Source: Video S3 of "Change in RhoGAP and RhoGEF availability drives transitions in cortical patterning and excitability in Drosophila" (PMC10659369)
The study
The authors ask how regulators of the small GTPase RhoA, which controls actomyosin contractility, shape cortical myosin in Drosophila egg chambers and early embryos. In the egg chamber, nurse cells pass their cytoplasm to the oocyte through ring canals ("dumping").

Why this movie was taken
To view nurse cell myosin at higher spatial and temporal resolution during dumping. It is a cultured egg chamber imaged by confocal microscopy. Grey signal is myosin, most likely the GFP-tagged regulatory light chain (Sqh::GFP), which also labels the overlying somatic follicle cells. The genotype (apparently unperturbed) and whether frames are projections are not stated. One panel; two time series of the same egg chamber are joined end to end, so view and magnification change at the join. Printed clock runs from 00:00:00 to 00:51:40; frame interval not stated. Scale bars 50 µm. The oocyte is probably to the right, as in the paper's figures.

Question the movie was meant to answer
How is myosin distributed in nurse cells as dumping proceeds, and does its behaviour change over time, and if so, how?

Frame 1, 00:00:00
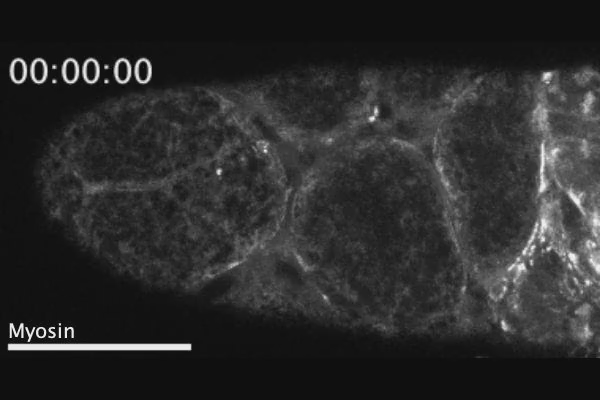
The subject is a germline cyst: in each *Drosophila* egg chamber, 15 nurse cells make cytoplasm for one oocyte and stay joined to it by ring canals, all wrapped in somatic follicle cells. In dumping, nurse cells empty through these canals. Earlier work in this system indicates that pressure differences between cells, set by size and cortical tension, drive the first flow without a rise in myosin contractility. Later, once cells have shrunk, waves of RhoA-driven cortical actomyosin deform them and help finish the transfer. The movie asks how nurse cell myosin makes that change.

At the start, the anterior and middle nurse cells are still large, roughly 40 µm across, rounded and smooth in outline, as expected of full, pressurised cells. Their myosin is sparse: a thin, fairly even cortical rim, and a faint mesh over the anterior pair where the section probably grazes cortex or overlying stretched follicle cells. The posterior end, presumably toward the oocyte, differs: myosin is concentrated in bright bands and beaded clusters around smaller profiles. These are most likely follicle cells at the nurse cell–oocyte border, since this marker labels the soma too and the matching region is dark in the study's germline-only myosin movie. One frame cannot show flow or waves.

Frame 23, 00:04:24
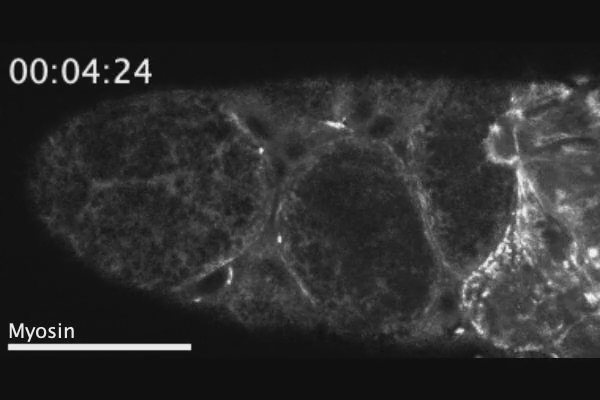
The large nurse cells keep a sparse, even cortex while the chamber already shortens, as expected of a first, pressure-driven phase of dumping. The border behind the posterior-most large cell advances about 7 µm but the anterior tip only about 2 µm, so the nurse cell compartment shortens from about 140 to 135 µm. Slow emptying would explain this, although drift or tilt could contribute and no flow is visible directly.

The liveliest myosin is at that border. A bright patch sharpens and tilts forward by about 2 min, then opens into a rounded, myosin-rimmed pocket about 10 µm across, bulging into the large cell by 00:04:24. Elongated profiles run back from it at right angles to the border, as columnar follicle cells would, so the pocket is probably the swollen end of a somatic cell; a bleb, backflow at a ring canal, or a structure entering focus are alternatives. Below it, myosin stays beaded along a rounded, probably somatic, profile.

No wave travels around any large cell. Dark ovals between nurse cells are probably follicle cell nuclei, making nearby bright foci potentially somatic.

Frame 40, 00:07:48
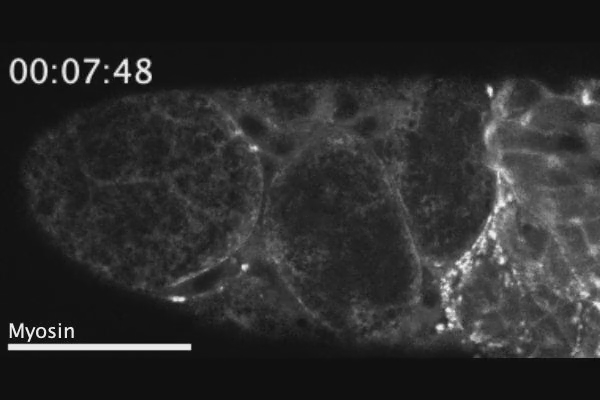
The nurse cell cortex shows its first local myosin spot: on the anterior flank of the posterior-most large cell, near the top of its interface with the middle cell, a patch a few micrometres wide brightens from about 00:06:36, peaks near 00:07:00 and is nearly gone by 00:07:36. A brief, local burst of RhoA activity could produce this, though a stretched follicle cell in the cleft might contribute. Neither large cell changes outline, and the rest of their cortex stays sparse with no travelling wave.

The bulge at the posterior border proves transient: the pocket loses its bright rim and becomes angular by 00:05:36, then settles into a shallow dome by about 00:07:00. Growth, myosin accumulation and partial retraction within minutes fit a bleb-like protrusion pulled back by recruited actomyosin. A myosin-poor, elongated profile runs straight back from it, among others like columnar follicle cells, so it is probably somatic; focal drift could mimic some of the loss. Beaded clusters persist just below.

The border again advances more than the anterior tip (about 5 against 2 µm), consistent with slow emptying continuing without strong contractility.

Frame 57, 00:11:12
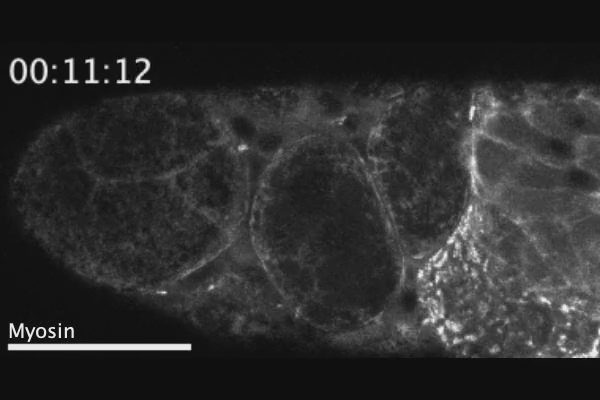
A second, stronger local myosin burst appears on the interface between the middle and posterior-most large cells, again mainly on the posterior-most cell's side. It brightens from about 00:08:36, is strongest around 00:09:00, lies farther down the interface by 00:09:36–00:10:00 and has faded by 00:10:36. This could be a short travelling pulse or two separate recruitment events; a stretched follicle cell in the cleft could also contribute. The middle cell's rim becomes more continuous by 00:11:12, either from modest cortical recruitment or a better-focused section. Both cells keep smooth, rounded outlines, so such bursts are too small and brief to deform them.

The compartment nevertheless shortens by another 3 µm or so, to about 128 µm, which supports emptying that does not depend on visible contraction.

Behind them, myosin clusters extend beyond the border as short rods and dots, probably partly because the section now grazes a myosin-rich surface. The packed, elongated profiles there, roughly 8–10 µm wide, look like follicle cells covering the oocyte.

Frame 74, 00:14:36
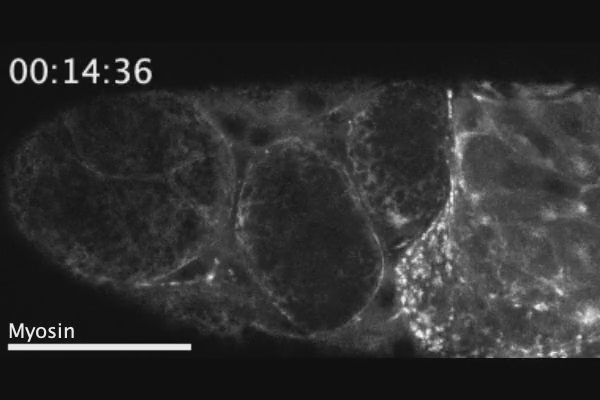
The middle nurse cell now sends a wave of cortical myosin part-way around itself. After a streak on its upper posterior flank at about 00:11:48, enrichment lines its base and lower anterior side by 00:12:24–00:12:48, moves up the anterior flank by 00:13:12–00:13:24, and reaches the upper flank and top by 00:14:00–00:14:24 as the base fades. The bright zone shifts continuously along the cortex at roughly 15–20 µm per minute, which fits local RhoA activation spreading to neighbouring cortex and then switching off; focal drift would not easily produce such an orderly sequence. The posterior-most large cell joins in late, with a coarse myosin mesh and a bright patch on its anterior and lower cortex by 00:14:36.

Both cells keep nearly constant widths and rounded outlines, so recruitment is still too weak or brief to deform them strongly. The posterior boundary moves forward about 4 µm but the anterior tip only about 2 µm, so the nurse cell compartment shortens by about 2%. That fits slow emptying, but tilt or drift could contribute.

Behind the boundary, the beaded clusters persist while the elongated profiles lose definition, probably as the focal plane shifts through follicle cells.

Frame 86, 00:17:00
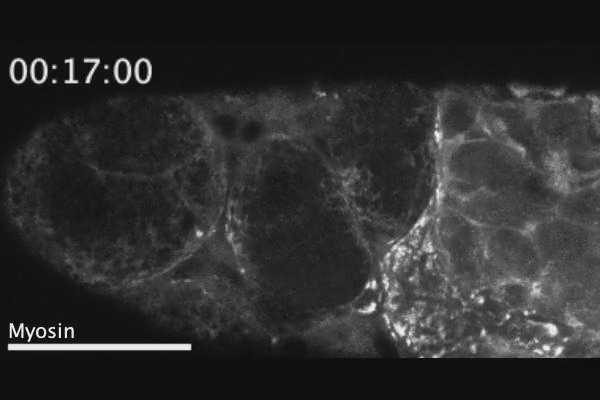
The middle nurse cell sends a second travelling wave of cortical myosin along the same route, about 3 minutes after the first. Enrichment brightens along its lower posterior flank by 00:15:00–00:15:24, lies along the base by 00:15:48 and on the lower anterior side by 00:16:12, then on the anterior flank by 00:17:00 as the posterior rim and base dim. A repeat in the same order argues for a self-renewing wave, probably RhoA activation followed by local inactivation; focal drift could still contribute to the fading.

The posterior-most large cell concentrates myosin at its lower tip by 00:15:24, loses that focus by about 00:16:12, then shows a mesh near the middle-cell interface. Neither cell pinches visibly, but the posterior boundary advances about 5 µm while the anterior tip hardly moves. The compartment is now about 120 µm long against 140 µm at the start, consistent with slow emptying before any strong contraction.

Behind it, myosin outlines rounded to polygonal profiles, strengthening their identification as follicle cells. A myosin-rich bar in the cleft curves around a dark oval and is probably somatic too.

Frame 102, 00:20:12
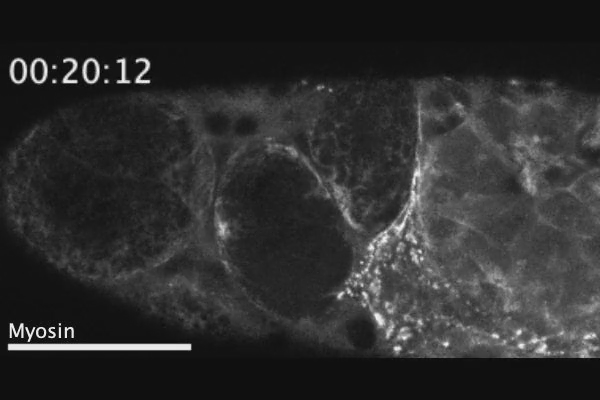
The middle nurse cell now keeps myosin active in several cortical patches at once, and its shape begins to respond. By 00:17:36–00:18:00 a myosin mesh spreads over its upper end while a separate streak brightens at its lower anterior edge. That streak fades after 00:18:36 as enrichment moves up the anterior flank, brightest there by 00:19:48–00:20:00, and by 00:20:12 myosin also lines the top and upper posterior flank. This is a third base-to-anterior passage at about 3-minute spacing, but the simultaneous patches make a single circulating wave too simple. The cell changes from an angular outline to a smoother oval, plausibly through rising cortical tension, although a changing section could contribute.

The posterior-most large cell gains a myosin rim by 00:18:00 and a coarse mesh by 00:20:12, again about 3 minutes after its previous recruitment. The posterior boundary advances about 5 µm, but the anterior tip now lies at or beyond the edge of the view, so this advance cannot be separated from movement of the whole chamber. The myosin ring in the cleft gives way to a beaded row reaching toward the middle cell's base, probably reorganising follicle cells.

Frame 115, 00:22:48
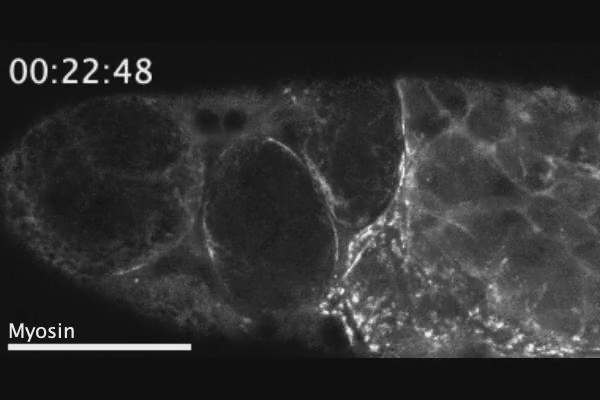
The middle nurse cell passes through a brief, whole-cortex myosin episode and then quietens. Myosin sharpens at its base by 00:20:36, spreads as a mesh around the periphery by 00:21:00 as the profile becomes smaller and rounder, fills much of the lower half by 00:21:36, and drains by 00:22:24. By 00:22:48 the cell is a smooth, elongated oval with a thin rim, streaked only on two flanks. This fits a RhoA-driven contractile pulse that rounds the cell, then relaxes.

The posterior-most large cell rounds away from its neighbour in the same minute and later presses back as its mesh fades. Such near-synchrony could reflect coupled contraction, but also a shared focal shift grazing both cortices; the profile's near-full recovery argues against lasting volume loss.

The posterior boundary still advances about 4 µm, yet the middle cell moves forward nearly as much, so much of this is displacement. Behind the cleft, beaded myosin partly aligns into straight cables, probably tightening follicle cell contacts.

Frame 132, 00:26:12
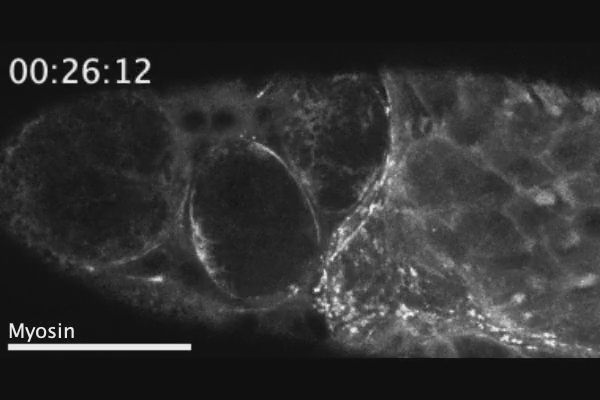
The middle nurse cell repeats its contractile cycle, which strengthens the case for recurring cortical pulses over random focal drift. Myosin lines its anterior flank by 00:23:00–00:23:24, extends to the lower anterior edge and base by 00:24:00–00:24:24, and becomes a peripheral mesh as the profile shrinks and tilts. The mesh spreads across the lower half by 00:25:00 and clears by 00:25:36 as the cell re-expands. The anterior flank is enriched again at 00:26:12, so similar stages recur roughly every 3 minutes, plausibly through repeated RhoA activation and delayed inhibition. Enrichment now tends to reach the flank before the base, the reverse of the earlier base-to-anterior passages, so wave direction is not fixed by cell anatomy. The mesh may partly be cortex pulled into the section as the cell deforms.

The posterior-most cell now alternates with its neighbour: its lower tip extends several micrometres into the cleft as the middle cell shrinks, then gains a myosin patch and retracts by 00:25:00. Mechanical coupling, or cytoplasm moving between cells, could explain this, but no flow is visible. The chamber mostly shifts anteriorly, so net emptying remains uncertain. Myosin in the cleft forms longer, nearly parallel cables, probably somatic.

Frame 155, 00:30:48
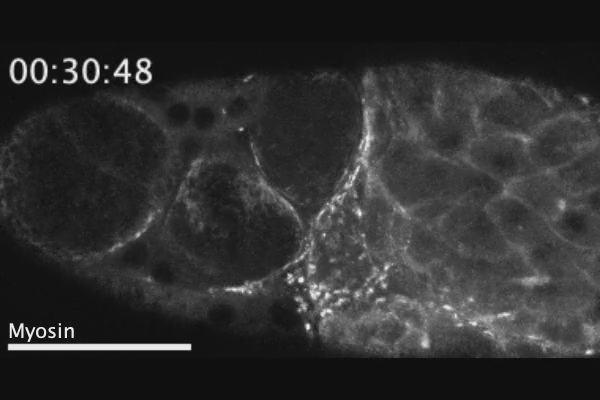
The two large nurse cells now cycle out of phase, and contraction deforms them more strongly. The middle cell's wave runs from its anterior flank (00:26:12) down to its base (00:27:12), at roughly 15–20 µm per minute and opposite to the earliest waves. A mesh then crosses its profile at 00:27:48–00:28:24 and clears by 00:29:12, while a new crescent again slides from flank to base by 00:29:48. Mesh recurs about every 2.6 minutes in this interval. The posterior-most cell does the reverse: it is mesh-filled at 00:27:00, clear and smooth at 00:28:24, rounded and mesh-filled at 00:29:12–00:29:36, then clear and expanded at 00:30:48. A shared focal shift cannot easily explain such alternation.

By 00:30:48 myosin gathers on the middle cell's upper side, where its surface flattens under the bulging neighbour, and its profile has shortened by about a quarter. Each cell probably yields as the other contracts, perhaps with cytoplasm moving between them. The anterior cell also brightens along its lower posterior rim. The posterior boundary advances about 7 µm, but the middle cell moves forward nearly as far and the anterior tip is out of view, so this is mostly whole-chamber movement, not measurable emptying.

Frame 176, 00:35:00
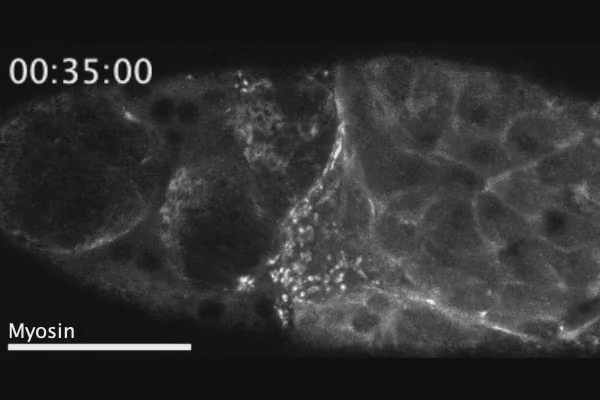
Both large nurse cells send myosin around their cortices in repeated waves that reshape them within a minute, and the anterior cells begin to join in. The middle cell's myosin passes from its upper side (00:30:48) down both flanks as it rounds, to a basal crescent by 00:32:12–00:32:48. A top arc from about 00:33:00 strengthens on the upper posterior flank by 00:33:36, then spreads as a mesh that is still building at 00:35:00, so this cycle lasts over 4 minutes.

The posterior-most cell keeps a faster beat. It lines its tip first, then shrinks under a dense mesh at 00:32:12, pulling away from the posterior boundary as its neighbour swells. It clears and re-expands by 00:33:36, then fills again by 00:34:48, about 2.5 minutes later. Unequal periods would by themselves make the pair drift in and out of phase; each cell probably runs its own RhoA oscillator, loosely coupled through contact or cytoplasm exchange.

The anterior cell's lower posterior rim dims after 00:31:30 and brightens again at 00:33:36–00:34:48, so it too recruits myosin repeatedly, without strong deformation. A notch there marks two adjoining anterior cells. The posterior boundary advances about 7 µm, mostly with whole-chamber movement.

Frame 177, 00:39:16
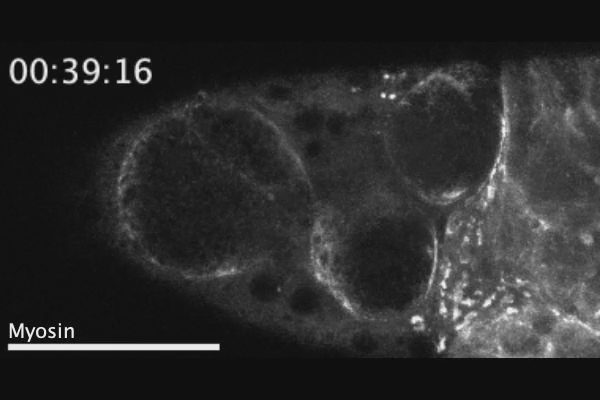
Cortical contraction is probably spreading further through the cyst: the anterior nurse cells, which until now brightened repeatedly only along their lower posterior rim, carry an almost continuous myosin rim, thickened into a mesh at the anterior end and brightest along the lower edge. The second recording, closer up, starts in this interval, so section or gain could add to the difference, and no wave can be followed across it.

The two posterior nurse cells remain recognisable by the beaded follicle cell clusters behind them. The middle cell carries a mesh along its anterior and lower anterior flank plus a thin posterior line, clearly separate from the somatic beads. The posterior-most cell, mesh-filled at 00:35:00, is round and mostly clear, with myosin at its top and in a basal crescent. These patchy patterns match stages of the earlier cycle, so their oscillators probably still run.

The wider view takes in the whole nurse cell row again. Corrected for scale it spans about 91 µm, against about 120 µm at 00:17:00 and 140 µm at the start. That supports real shrinkage, although the section may differ. A faint line across the anterior profile may be the interface between two anterior nurse cells.

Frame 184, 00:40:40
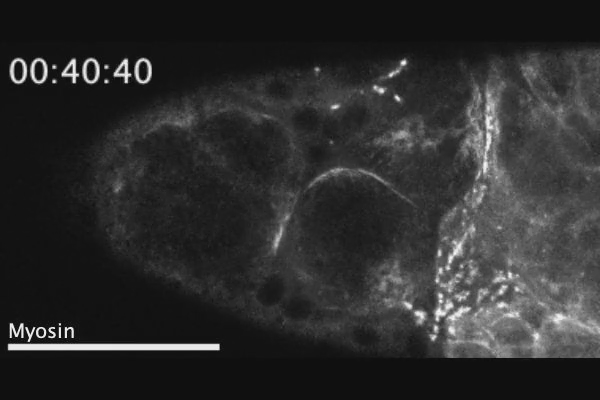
The two posterior nurse cells now trade shape within about a minute as cortical waves cross them. The posterior-most cell contracts: its basal myosin crescent compacts and moves inward by 00:39:40, merging with the upper mesh into a dense honeycomb by 00:40:04, then thinning to a small patch by 00:40:40. The follicle-lined boundary beside it shifts about 4 µm anteriorly, as if pulled or yielding.

Meanwhile, myosin in the middle cell passes from its anterior flank to its posterior and basal cortex, and the cell swells, its upper edge rising roughly 10 µm. As basal myosin fades, a fresh arc grows across the stretched top. RhoA activation with delayed inhibition could produce this succession; cytoplasm exchange or release from its neighbour's pressure could explain the swelling, though flow is not visible.

A separate streak brightens where the anterior profile meets the middle cell, following the anterior profile's own edge, so it is probably anterior-cell cortex. The rest of the anterior rim largely fades, so its recruitment was probably transient, unless focus shifted. A notch where the faint line meets the surface supports an interface between two anterior nurse cells.

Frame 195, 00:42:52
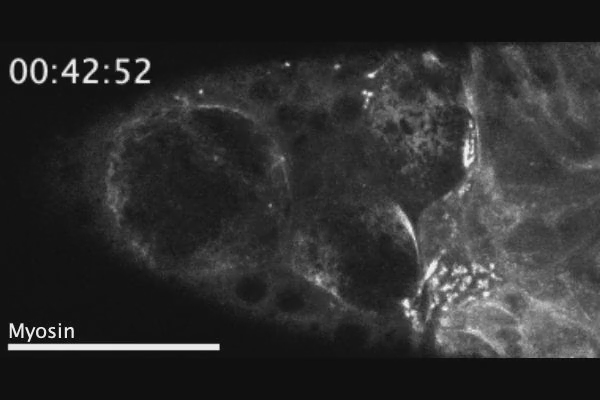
The two posterior nurse cells trade shape again as cortical waves sweep through them. The posterior-most cell rounds up away from its neighbour by 00:41:28, its mesh replaced by a crescent on the anterior and lower cortex. The crescent thins by 00:42:04, then the cell's tip extends several micrometres into the cleft while a new mesh spreads over its upper half, about 3 minutes after the last one.

The middle cell first broadens to the posterior boundary, then shrinks toward its base as myosin moves from its top to its posterior flank, and a second patch brightens at its lower anterior edge. Recurring RhoA activation could drive both cycles; cytoplasm exchange remains unproven.

The streak between the middle and anterior cells slides roughly 10 µm down the anterior profile's own curved edge, which supports its belonging to anterior-cell cortex and suggests a travelling wave there too. The anterior rim also returns by 00:42:52 as that profile rounds, supporting repeated recruitment in these cells.

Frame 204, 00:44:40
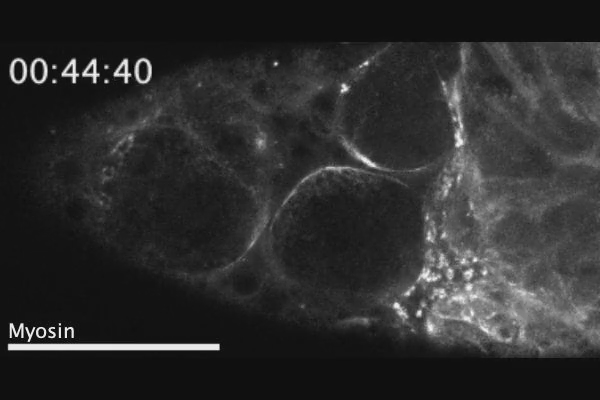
The two posterior nurse cells reverse roles again as myosin waves cross their cortices. Posterior-flank myosin in the middle cell fades by 00:43:28; the cell then swells quickly, its top rising almost 10 µm while a new myosin arc forms there between 00:43:40 and 00:44:04. The posterior-most cell withdraws its tip from the cleft by about as much. Its upper mesh breaks up, and myosin reappears along the lower cortex, sharpening from a mesh into a crescent by 00:44:28, probably as the same thin cortical sheet turns edge-on.

The basal crescent recurs 3 minutes after its previous appearance and the middle cell's top arc after about 3.5, supporting self-renewing RhoA pulses with delayed inhibition that keep slightly different time in each cell. Cytoplasm may move between the cells, but displacement alone could explain their reciprocal shapes.

The anterior cell's enrichment shifts from its top to its lower posterior edge, which yields about 5 µm as its neighbour swells, strengthening the evidence that it pulses too. Swelling restores the middle cell to about 30–35 µm across, so its earlier shrinkage was largely reversible.

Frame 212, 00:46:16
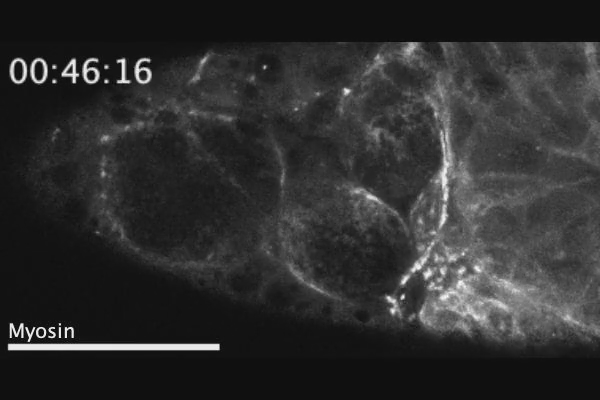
The posterior-most nurse cell begins another contractile cycle, about 3 minutes after the last. Its lower anterior crescent breaks into a mesh, which fills the anterior flank and top by 00:45:16 as the cell narrows and rounds away from its neighbour. The mesh then sweeps inward, crosses the profile by 00:46:04 and fragments. Meanwhile, the lightly decorated lower cortex re-extends into the cleft, consistent with yielding where myosin is sparse.

The middle cell follows about half a minute later: its top arc spreads down the anterior flank as it rounds, then after 00:45:40 it shrinks from about 36 to 31 µm across. Haze covers its upper half, probably cortex tilted into the section, and enrichment splits between the upper posterior and lower anterior rims. Here the cells overlap in contraction before trading shape, supporting loosely coupled RhoA oscillators.

Anterior-cell myosin moves from its lower posterior edge to its top and anterior flank, then thins to a beaded rim. Behind the nurse cells, beaded myosin aligns into a straighter cable beside a lens-shaped, probably follicle, cell.

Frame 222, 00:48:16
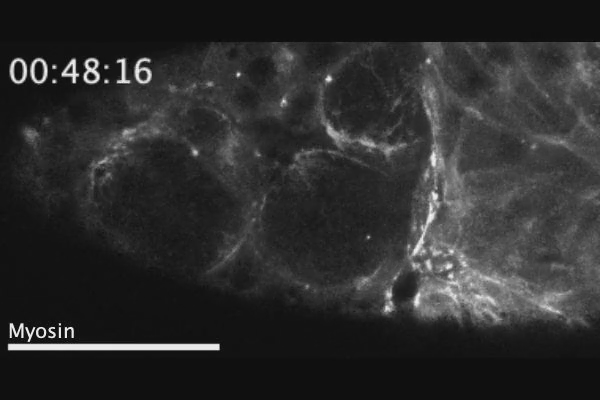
The two posterior nurse cells trade shape again. The posterior-most cell pulls its tip about 10 µm out of the cleft as myosin gathers at its lower anterior corner (00:46:40–00:46:52), then lines the lower cortex as a thin crescent on a round, clear profile by 00:47:16. About a minute later that crescent thickens into a ragged mesh with inward filaments, opening its next contraction. The crescent's roughly 3-minute return fits repeated RhoA activation with delayed inhibition.

The middle cell keeps shrinking beneath an upper mesh until 00:46:52, then clears and swells to about 37 µm across. Its new top arc forms only after this swelling, around 00:47:52, almost 4 minutes after the last, so its period is not fixed. Swelling could reflect relaxation, inflow or both.

The swelling cell displaces the anterior interface about 6 µm and flattens the lens-shaped follicle cell. Anterior myosin builds along the top and anterior flank, where a small rounded profile separates from the larger one, supporting two adjoining anterior nurse cells.

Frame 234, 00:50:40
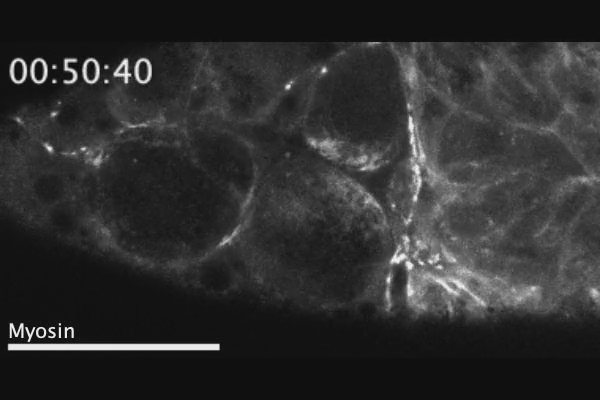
The two posterior nurse cells contract in overlapping cycles again. In the posterior-most cell, the lower crescent grows into a dense mesh by 00:48:40. The mesh draws up into a compact cap by 00:49:04 and fades, opening a gap of about 10 µm. Wisps return near the posterior boundary by 00:49:52 and form a basal crescent by 00:50:40, on a clear, round tip about 5 µm deeper in the cleft. The crescent's return after about 3.5 minutes fits renewed RhoA activation, although some loss may reflect cortex leaving the section.

The middle cell strengthens its top arc and extends it down the anterior flank as it rounds from about 36 to 32 µm. Myosin then spreads inward as mesh after 00:49:28, about 4 minutes after its last mesh, leaving the upper posterior flank enriched as the opposite shoulder bulges anteriorly, probably yielding where myosin is sparse.

Anterior-cell enrichment shifts from the anterior flank to the edge facing the middle cell. The posterior boundary advances about 5 µm while the anterior cell's front rim does not, and the nurse cell row now spans about 74 µm, against 91 µm at 00:39:16. Individual pulses reverse, yet this gradual shortening fits continued emptying, although a changing section could contribute.

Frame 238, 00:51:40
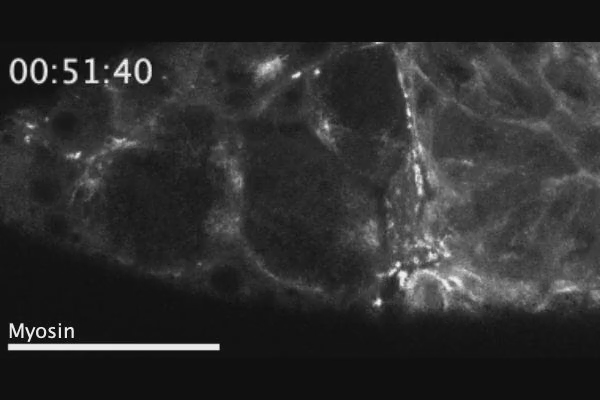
The cyst ends the movie still cycling, with the two posterior nurse cells changing roles once more. In the posterior-most cell, the basal mesh sharpens into a crescent by 00:50:52, thins by 00:51:16 and leaves an anterior-corner patch with fainter wisps at the posterior side by 00:51:40. The middle cell's myosin moves down its posterior flank toward the base, while a thin basal rim appears. As its upper cortex clears, the cell bulges into the cleft, consistent with local relaxation, inflow or both.

The anterior cell's edge facing it yields about 3 µm and carries a broad mesh, probably tilting or contracting cortex. Somatic beads and the dark oval also rearrange by 00:51:40; that last step spans 24 seconds, twice the usual interval, and a focal shift may exaggerate it further.

Overall, nurse cell myosin changes from a sparse, even cortex with brief local spots to recurring, deforming waves, probably driven by RhoA. Most single shape changes reverse while the nurse cell row gradually shortens; net transfer to the oocyte is not measured here.

